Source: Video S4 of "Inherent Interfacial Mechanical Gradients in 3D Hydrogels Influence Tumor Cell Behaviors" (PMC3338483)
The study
The authors embed OSU-2 cells, human glioblastoma multiforme cells isolated from a patient, in Matrigel (a soft hydrogel) resting on rigid glass. They compare cell shape, actin and migration at different heights above the glass and at several Matrigel concentrations.

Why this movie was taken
It is part of the live-tracking set, in which cells were filmed at the lowest and highest planes of each gel. This one is a higher observation plane (more than about 500 µm) in 55% v/v Matrigel. Cells were pre-labelled with Cell Tracker Green CMFDA, a whole-cell dye (green); the grey image appears to be transmitted light. Confocal imaging began about 16 h after embedding, with one image every 20 min for 12 h; the file has 36 frames. No clock or scale bar is visible in the frames supplied. Gels often swelled during filming, and the authors corrected the movement by aligning the stacks; whether any shift remains here is not stated.

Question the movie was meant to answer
What shapes do the cells take, and how, if at all, do they move, at this height in the gel?

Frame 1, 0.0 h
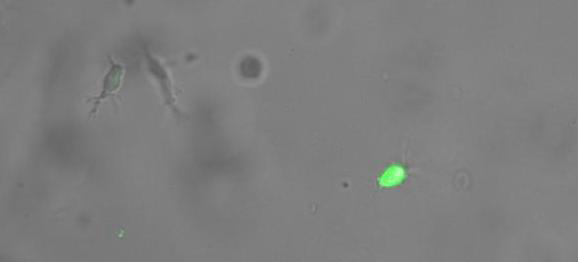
These glioblastoma cells sit in Matrigel, a laminin- and collagen IV-rich basement-membrane gel whose mesh is far finer than a cell body. To move here, a cell normally extends actin-driven protrusions, grips the matrix through integrins, pulls with actomyosin and squeezes its nucleus through, often loosening the gel with proteases. Traction also tests stiffness. On other soft gels, most studies find that single cells sense a rigid base through only several micrometres, though some predict longer ranges (PMC6027966), so at more than 500 µm these cells probably feel mainly the gel itself. The movie asks what shape and motility that setting allows.

About 16 h after embedding, the cells have already engaged the matrix in different ways. The weakly labelled cell has a compact body with a thick process that branches into fine tips at one end and a thinner process at the other, suggesting it is probing along one axis. Its neighbour is a long, tapered spindle with little visible dye. The brightly labelled cell, farther away, is a short oval with only hair-thin extensions, so it is less polarized. CMFDA is trapped in living cells after esterase cleavage; the uneven brightness may reflect loading, dilution by division or depth relative to the optical section. One frame cannot show whether any of them migrates.

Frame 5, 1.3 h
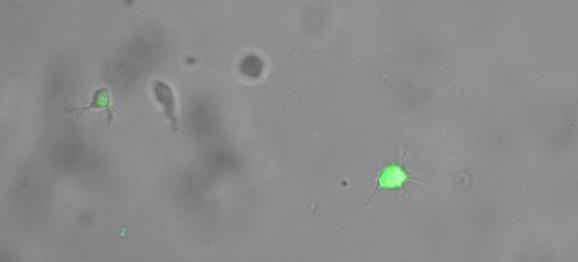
The two neighbouring cells are migrating by a protrude-and-pull cycle, while the bright cell probes without travelling. The weakly labelled cell pulls its body most of one body length toward its branched end. One branch swings out sideways and lengthens, a second process thickens beneath the body, the old thick branch disappears, and the thin rear process fades. The branched end was therefore the front, and branching probably lets the cell choose among grips, keeping adhesions that hold and withdrawing others. Its dye brightens as the body compacts, perhaps through thickening or a focus change, not new dye.

The spindle loses its long upper tail mainly between 0.3 and 0.7 h, then shortens into a teardrop as its lower tip forks and keeps one branch. Such abrupt retraction suggests adhesion release under actomyosin tension. The bright cell rounds slightly and radiates long, straight, thin processes in several directions. It and nearby inert objects stay put, so gel drift cannot explain the neighbours' advance.

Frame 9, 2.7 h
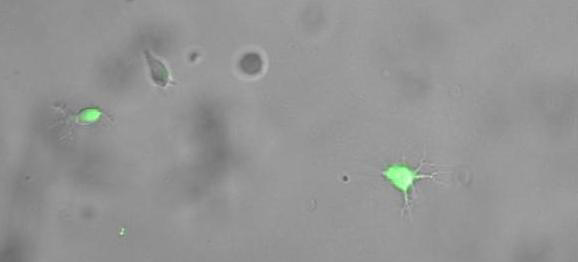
All three cells are now choosing a direction by consolidating some protrusions and losing others. The bright cell withdraws or loses its upper and lower-left processes by about 2.0 h, then builds two neighbouring ones into thicker, branched arms. Dye-filled cytoplasm enters their bases and the body becomes angular, as if pulled along both. This suggests actin-rich probes that found grip are being reinforced under tension. Its small shift toward the arms may be the start of travel.

The spindle reverses polarity: its lower tail retracts as it rounds by 1.7 h, then between 2.0 and 2.3 h a long process shoots from the opposite end and the body follows, leaving fine fibres behind. The upper tail lost earlier therefore did not mark a permanent rear.

The weakly labelled cell advances more steadily, about one body length, behind a widening fan of branches, while its former lower process becomes a thin trailing one. Inert objects barely move, so these displacements are largely the cells' own.

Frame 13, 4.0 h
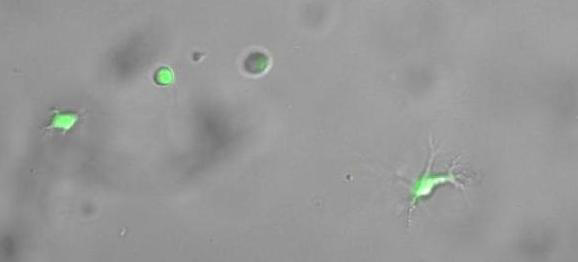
The bright cell has turned from probing to pulling itself forward. Its forward arm grows a fan of fine branches by 3.0-3.3 h, then thickens as dye-filled cytoplasm fills it, and by 4.0 h the whole body is stretched into it. The body moves most of a body length, more than the slight drift of nearby debris. The fan has probably gripped enough Matrigel for actomyosin to draw cytoplasm forward. The lower arm persists as a likely rear anchor, while another branched process lengthens sideways, so steering may still be open.

The weakly labelled cell advances about one body length, fastest early. Its body enters its own fan, leaving short stubs at angular corners, as if it is catching up with its front.

The spindle's reversal fails: its long process shortens from 3.0 h and it becomes a smooth sphere by 4.0 h. Pre-division rounding, detachment or early death could explain this. Its brightening may reflect compaction or focus, since debris loses signal. The haloed sphere called inert gains dye, so it may be a cell.

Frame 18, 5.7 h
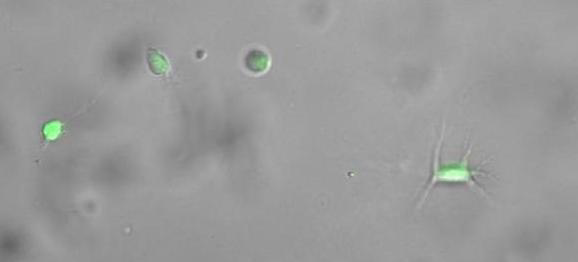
The spindle's rounding proves to be a pause: it regrows opposite processes within 20 minutes, by 4.3 h. This argues against death, and no second daughter appears in view to support division. Its lower, forked tail then withdraws by 5.0 h and the body shortens as it advances toward the other process, resuming the reversal I called failed. Its dye dims as it spreads, supporting compaction as the cause of the brightening.

The bright cell finishes its pull. Its bent body straightens by 4.7 h, then shortens into a bar as the rear advances about half a body length. Long, taut processes leave its corners, suggesting tension balanced between several grips, with the old rear anchor still stretched behind.

The third cell, dim at first, now has the most intense dye, so it was not simply poorly loaded; it probably lay partly outside the optical section. It advances until about 5.0 h, then stalls, rounding up as its front prongs shrink. A fine trailing process remains. A speck ahead moves toward it more than other debris does, possibly gel drawn in by traction, though uneven drift could contribute.

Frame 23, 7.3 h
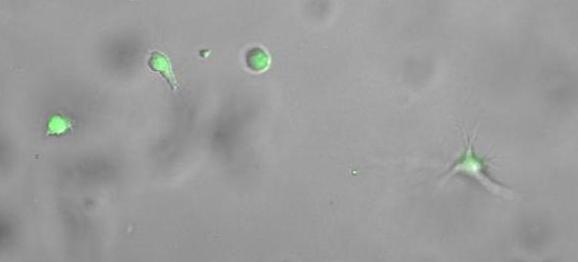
The bright cell is trading several balanced grips for one dominant arm. From 6.3 h the lower process farthest from its old rear thickens and lengthens into a broad, blunt-tipped arm, while the long upper rear process fades by about 6.7 h and the lower rear anchor shortens. The bar-shaped body is drawn into a triangle and shifts roughly half a body length forward, beyond debris drift. Tension is probably being redistributed onto the adhesions that held. The arm shows little dye, but the whole cell's CMFDA signal is falling, so the arm may lie outside the optical section rather than lack cytoplasm.

The spindle reverses again. It advances slightly and becomes blunt, then a fine thread at its former rear grows after 6.7 h into a dye-filled tail by 7.3 h, with the body sliding back.

The third cell begins to turn round. Its front prongs are gone by 6.3 h and its long trailing process fades by about 6.7 h. Short spikes then grow mainly from its former rear, with a brief stub on another side, and the body eases about a third of a body length toward them beyond local drift. Losing both old ends probably let polarity be reset. The haloed sphere stays round, without protrusions; its fuller dye may reflect focus.

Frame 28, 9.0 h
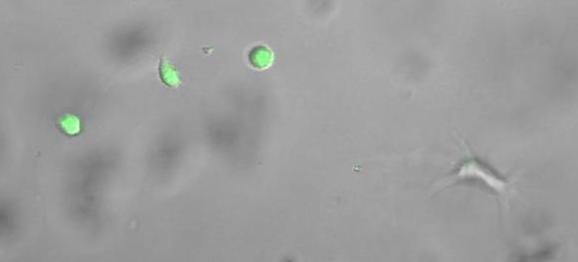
The far cell is finishing a second pull cycle. Its body extends into the dominant arm between 7.7 and 8.3 h, turning the triangle into a thick bar by 9.0 h. The arm's blunt tip stops advancing and sprouts fine processes, while the upper rear processes shorten and the lower rear ones still hold. Traction has probably drawn the body up to its grip, and the new front is probing again. Its CMFDA signal almost disappears although the body stays visible, probably because the cell left the thin confocal section; a nearby speck dims too.

The spindle's dye-filled tail proves to be a new front. Its body flows into it, showing a waist at 8.0 h that may mark a squeeze through tight gel, and advances more than half a body length. It compacts by 8.7 h, then extends a short process backward.

The third cell moves back the way it came. It creeps about half a body length, beyond local drift, behind the spikes on its former rear, and these spikes then shrink. With the turn that began earlier, this is a reversal of polarity rather than a renewed advance. The haloed sphere shifts only as much as debris, so it is carried passively.

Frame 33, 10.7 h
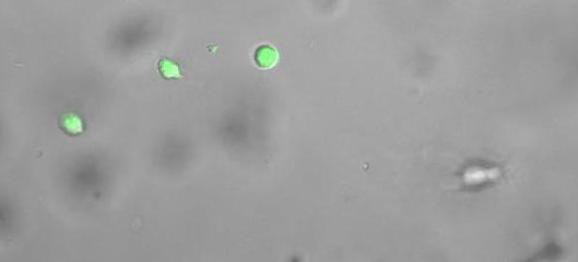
The far cell is giving up the polarized bar shape, and its new front fails to start a third advance. Its front end swings back and the body straightens by 10.0 h, then contracts into a short, two-lobed form by 10.3 h as processes at both ends shorten or fade. Probably front adhesions slipped and actomyosin tension pulled the cell in. Loss of focus could hide thin processes, and the waist alone does not show division. Its CMFDA stays absent, so dye cannot settle this. Nearby specks shift toward it more than distant ones; traction or uneven gel swelling could explain that.

The spindle switches polarity again. Its backward process shortens by 9.7 h as the body draws toward it, a fraction of a body length, rounding by 10.0 h. A pointed tip then forms on the opposite side by 10.3 h, and the body eases back toward it.

The third cell stalls again, with little displacement beyond drift. The haloed sphere remains round and passive.

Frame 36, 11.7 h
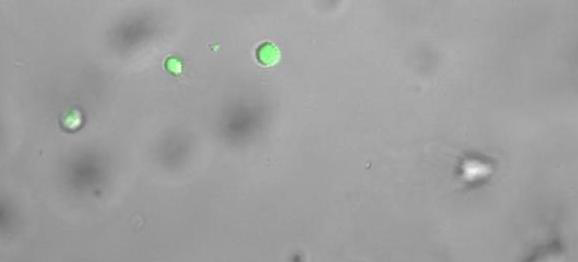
All three motile cells end the movie compact and weakly polarized, having withdrawn visible protrusions without replacing them. The far cell draws its forward lobe into the main body, becoming a wedge by 11.3 h and a short, angular mass by 11.7 h. This weakens the division reading and fits contraction after lost front grip, though its remaining short processes suggest it is not fully detached. The body shifts rearward slightly more than debris.

The cell nearest the haloed sphere swings its pointed tip sideways by 11.0 h, then resorbs it into an oval by 11.7 h, barely moving beyond drift. Its neighbour loses its angular corner and rounds by 11.0 h. Its CMFDA fades and becomes patchy as its rim darkens; the far cell also lost dye while remaining visible, so leaving the optical section is more likely than early damage, though damage is not excluded.

Simultaneous rounding could be chance, a softening gel, or light stress, and defocus may hide fine processes. Earlier recoveries show that rounding can be reversible. Over 12 h, these cells alternate branched or spindle-shaped pulling with rounded pauses. Two of them still end two to three body lengths from their starting places in the gel; repeated reversals cancel nearly all net travel only in the spindle.

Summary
These glioblastoma cells move through Matrigel in cycles. Thin, probably actin-rich processes probe the gel, one or two that appear to grip are reinforced, cytoplasm fills them and the body is pulled in. Adhesion and actomyosin tension are inferred.

The far cell shows this best. It radiates processes by 1.3 h, builds branched arms by 2.7 h, stretches into one by 4.0 h and shortens into a taut bar by 5.7 h. A second pull runs from 6.3 to 9.0 h, then it contracts. The initially dim cell advances behind a branched front until about 5.0 h and stalls; from about 6.7 h spikes form at its former rear and it moves back almost one body length by 9.0 h. The spindle rounds by 4.0 h, recovers and repeatedly reverses, with almost no net travel through the gel. All three are compact by 11.7 h. The haloed sphere never protrudes and drifts passively.

CMFDA mainly tracks depth here. Cells and inert specks gain and lose signal at different times, as expected if the gel moves slowly through the optical section. The spindle's brightening when it rounded at 4.0 h, and dimming when it spread, is the best sign that shape also matters.

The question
The movie answers this partly. Shapes are clear: branched or spindle-shaped at 0.0 h, many-armed at 2.7 h, bar-like with long thin processes at 5.7 h, tapered or bent at 9.0 h and rounded at 11.7 h. Each motile cell changes shape repeatedly.

Movement is also real. The far cell gains roughly two body lengths beyond debris drift, mostly between 2.7 and 9.0 h, and the initially dim cell travels about three before 5.7 h. The spindle mostly shuttles.

With three motile cells, no scale bar, residual drift and loss of focus late on, speeds and depth movement remain uncertain. This clip alone cannot show an effect of height. In the paper's low-plane film of the same gel, the main tracked cell stays a long, smooth spindle for all 12 h, which suggests a difference but rests on very few cells.

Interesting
1. Two of the three cells go back over ground they had crossed: the spindle repeatedly, the initially dim cell once. They may be reusing a loosened track, or their polarity may be unstable. The reversals are clear; a track is a guess. Fluorescent laminin or quenched collagen IV, with and without protease inhibitors, would reveal remodelling.

2. In the far cell, an arm forms first and the body follows over one to two hours. In the first pull, dye is seen entering the arm; in the second, the dye was leaving the section, so only the body outline shows the order. Grip may have to mature before the cell commits. I am fairly sure of the order, not the cause. Actin and adhesion reporters, embedded beads to map traction, and myosin inhibition would test it.

3. The motile cells become compact together near the end. The paper's high-plane films in 40%, 70% and 85% Matrigel also end with mostly compact cells, so chance is less likely. Gel softening, light damage or the loss of focus seen in several of these films could each contribute. Confidence in any one cause is low. Full z-stacks, a viability dye, less light and unilluminated control gels would separate these.

